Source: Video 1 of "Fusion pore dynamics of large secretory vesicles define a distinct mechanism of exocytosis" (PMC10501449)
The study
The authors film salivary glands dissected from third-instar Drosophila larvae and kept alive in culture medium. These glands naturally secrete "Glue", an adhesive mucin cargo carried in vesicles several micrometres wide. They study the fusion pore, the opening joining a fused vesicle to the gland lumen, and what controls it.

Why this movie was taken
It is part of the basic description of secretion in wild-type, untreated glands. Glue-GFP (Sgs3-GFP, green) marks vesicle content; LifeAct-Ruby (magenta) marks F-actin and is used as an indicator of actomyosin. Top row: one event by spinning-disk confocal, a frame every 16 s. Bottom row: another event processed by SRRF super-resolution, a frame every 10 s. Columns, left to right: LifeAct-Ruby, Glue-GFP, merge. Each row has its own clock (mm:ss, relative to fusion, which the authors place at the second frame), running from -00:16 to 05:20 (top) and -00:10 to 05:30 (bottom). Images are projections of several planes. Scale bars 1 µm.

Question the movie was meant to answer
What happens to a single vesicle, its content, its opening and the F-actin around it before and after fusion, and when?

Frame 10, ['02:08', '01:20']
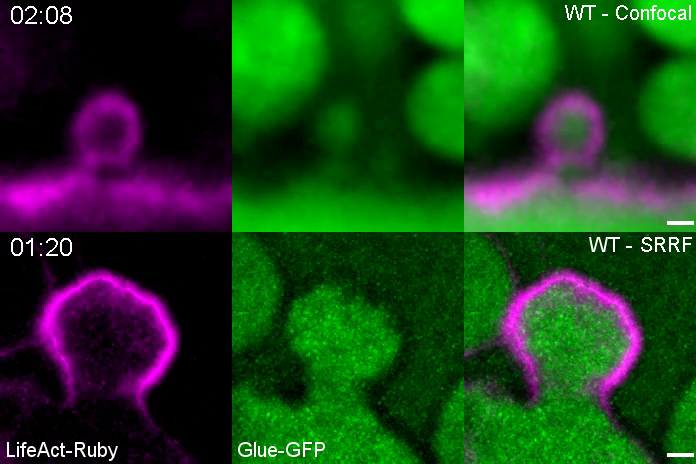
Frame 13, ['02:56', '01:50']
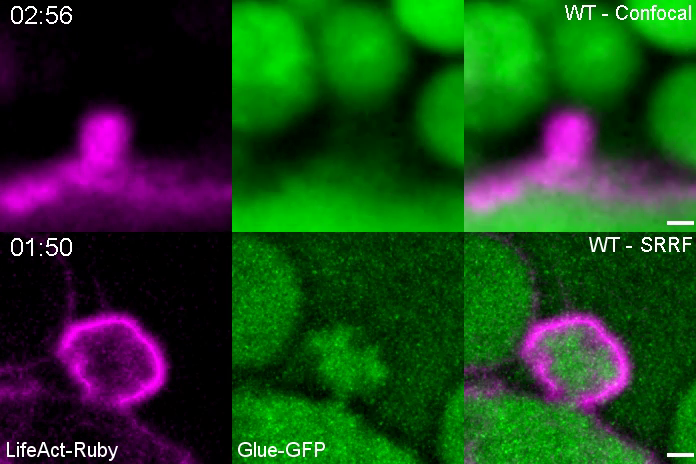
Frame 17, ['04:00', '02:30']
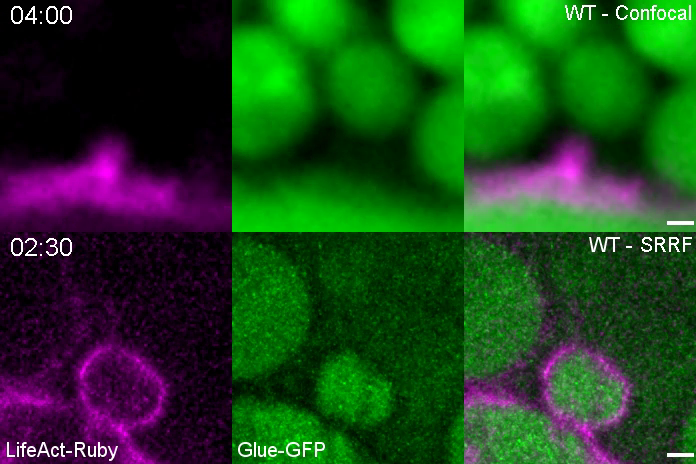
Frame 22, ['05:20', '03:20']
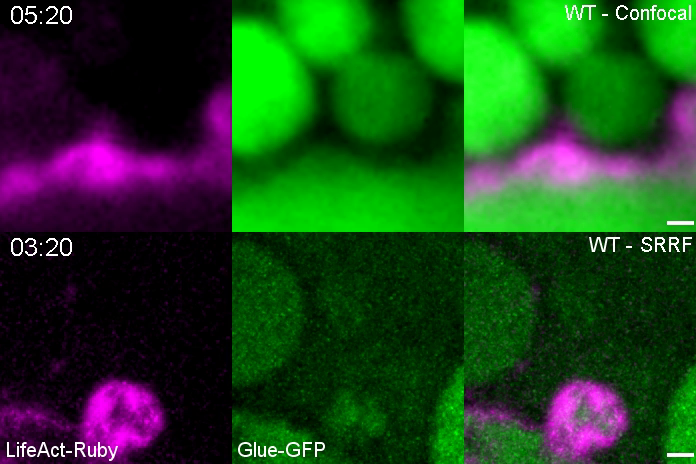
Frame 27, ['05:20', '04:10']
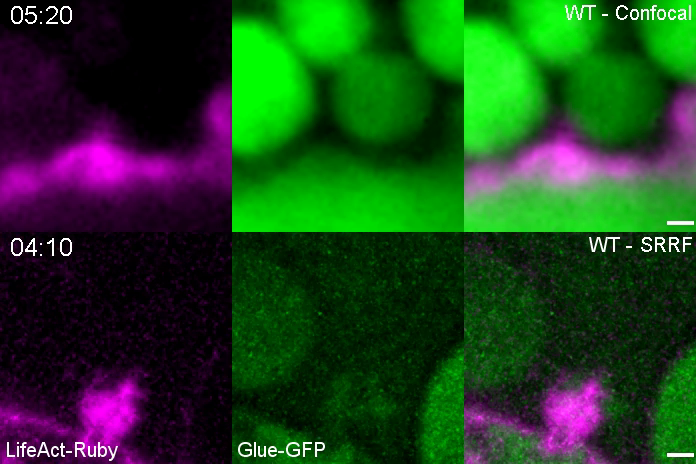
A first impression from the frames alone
The vesicle ends as a crumpled actin-rich plug rather than flattening into the apical surface. Frames: the Glue outline becomes scalloped and then star-shaped, F-actin-lined folds cut through the cavity, and the vesicle ends as a compact ragged plug attached at the cortex. The confocal ring likewise becomes a column projecting into the cytoplasm. Inference: the membrane is probably folded in place and held for retrieval. This differs from the membrane integration described earlier for this gland. No membrane marker is present, so membrane fate is not shown directly.

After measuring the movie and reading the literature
Emptied secretory vesicle crumples into an actin plug
After emptying, giant glue vesicles in the fly salivary gland are squeezed into a folded, actin-filled knob that stays at the cell surface for a minute or two before fading, rather than opening out flat, which is the 'membrane crumpling' the source paper already describes.

Missing test first: no membrane is labelled, so the movie cannot show where the vesicle membrane goes. It shows glue and F-actin only.

A glue vesicle several micrometres wide brings a large area of membrane to the cell surface. That membrane must either spread into the apical surface or be kept aside. The first reader saw a crumpled actin-rich plug and inferred folding in place.

The plug is there in 2 of 2 events. In the SRRF event the glue outline goes from smooth (solidity 0.96 at 01:10) to star-shaped (0.82 at 01:50), then actin fills the cavity: core-to-ring ratio rises from 0.33 to 0.73 by 03:30, with septa between glue pockets and a ragged knob by 04:10. In the confocal event a hollow ring becomes a solid column, 3 um tall at 02:56. It is not the end state: the column sinks to a mound and the SRRF knob fades by 05:30. Glue also re-rounds briefly at 02:20.

Counting this movie, V5 and V6, 4 of 4 annotated wild-type crumpling events form a knob, while 2 of 2 LifeAct full collapses leave no standing knob. But a dense mass is not unique to crumpling: kiss-and-run with actomyosin makes one too, and a full collapse gains a cortical myosin patch. In V5 the two centred myosin-impaired vesicles stay round, yet a Zipper-KD neighbour closes into a bright mass, so dependence on myosin rests on the paper's frequencies (Fig. 3A), not on these examples.

The best explanation is actomyosin-driven membrane crumpling. The membrane evidence is the paper's FIB-SEM, showing a deeply folded vesicle still open to the lumen (Fig. 1F). Retrieval by endocytosis is cited there, not seen here.

The paper says all this. Video 1 is captioned as membrane crumpling, Fig. 1B prints this same vesicle at 01:50 and 04:10, Figs 1A and 8 draw the folded plug, and the Discussion describes folding without incorporation. The nearest other paper I opened scores falling vesicle circularity as crumpling in the same gland (Swip-1); the older integration view is Tran et al. 2015. Kamalesh et al. 2021 could not be opened. Nothing in the submitted finding is left as new.

One side detail remains. In 3 of 3 LifeAct crumpling events the coat dims, then brightens as the cavity turns solid, and this survives comparison with in-frame cortex or structures. Clipping, varying references and densification are not excluded, and myosin in V6 shows no rebound, so I give it a low chance of being real and new.

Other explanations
(1) Membrane integrates and the plug is leftover F-actin (end state as in Tran et al. 2015): about 5%. For: no membrane marker, and the knob sinks into the cortex late. Against: glue pockets between actin septa, and folded membrane in the paper's FIB-SEM. (2) Projection makes a collapsing shell look filled: about 1%. It probably adds to core signal but does not make notched glue and septa. (3) SRRF artefact: under 1%; the confocal event also gives a solid column. (4) Kiss-and-run with detachment: about 1%. A dense actin mass alone would fit it, but in both events here the knob stays at the cortex and no intact glue vesicle is displaced away; contact in z was not tested.

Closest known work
PMC10501449 (source, opened): same event and interpretation, plus FIB-SEM; nothing left as new in the submitted finding. PMC10038153 (Swip-1, 2023, passages read): nearest other opened paper; same gland, falling circularity of LifeAct vesicles scored as crumpling in the last third of secretion (20 WT vesicles), reduced in zip RNAi. It differs in not resolving the septated plug in the passages read. PMC4686765 (Tran et al. 2015, passages read): same gland, reports complete membrane integration, the older view the reader contrasts. Kamalesh et al. 2021 (PMC8191493, not in the open collection): known only as cited, for crumpling without integration.

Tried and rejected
First segmentation found no vesicle before frame 15 and was replaced by a seeded watershed, which still cuts through the neck at frames 7-9, so those areas are approximate. Glue solidity after about frame 24 (0.62-0.83) rejected as near background. Confocal integrated actin after about 03:28 rejected because the cortex drifts into the window. Confocal frames 23-35 rejected as held copies. The earlier claim that vesicles without effective myosin stay round was narrowed to the two centred examples. Myosin peak in V6 rejected as a test of two rounds because it is saturated.

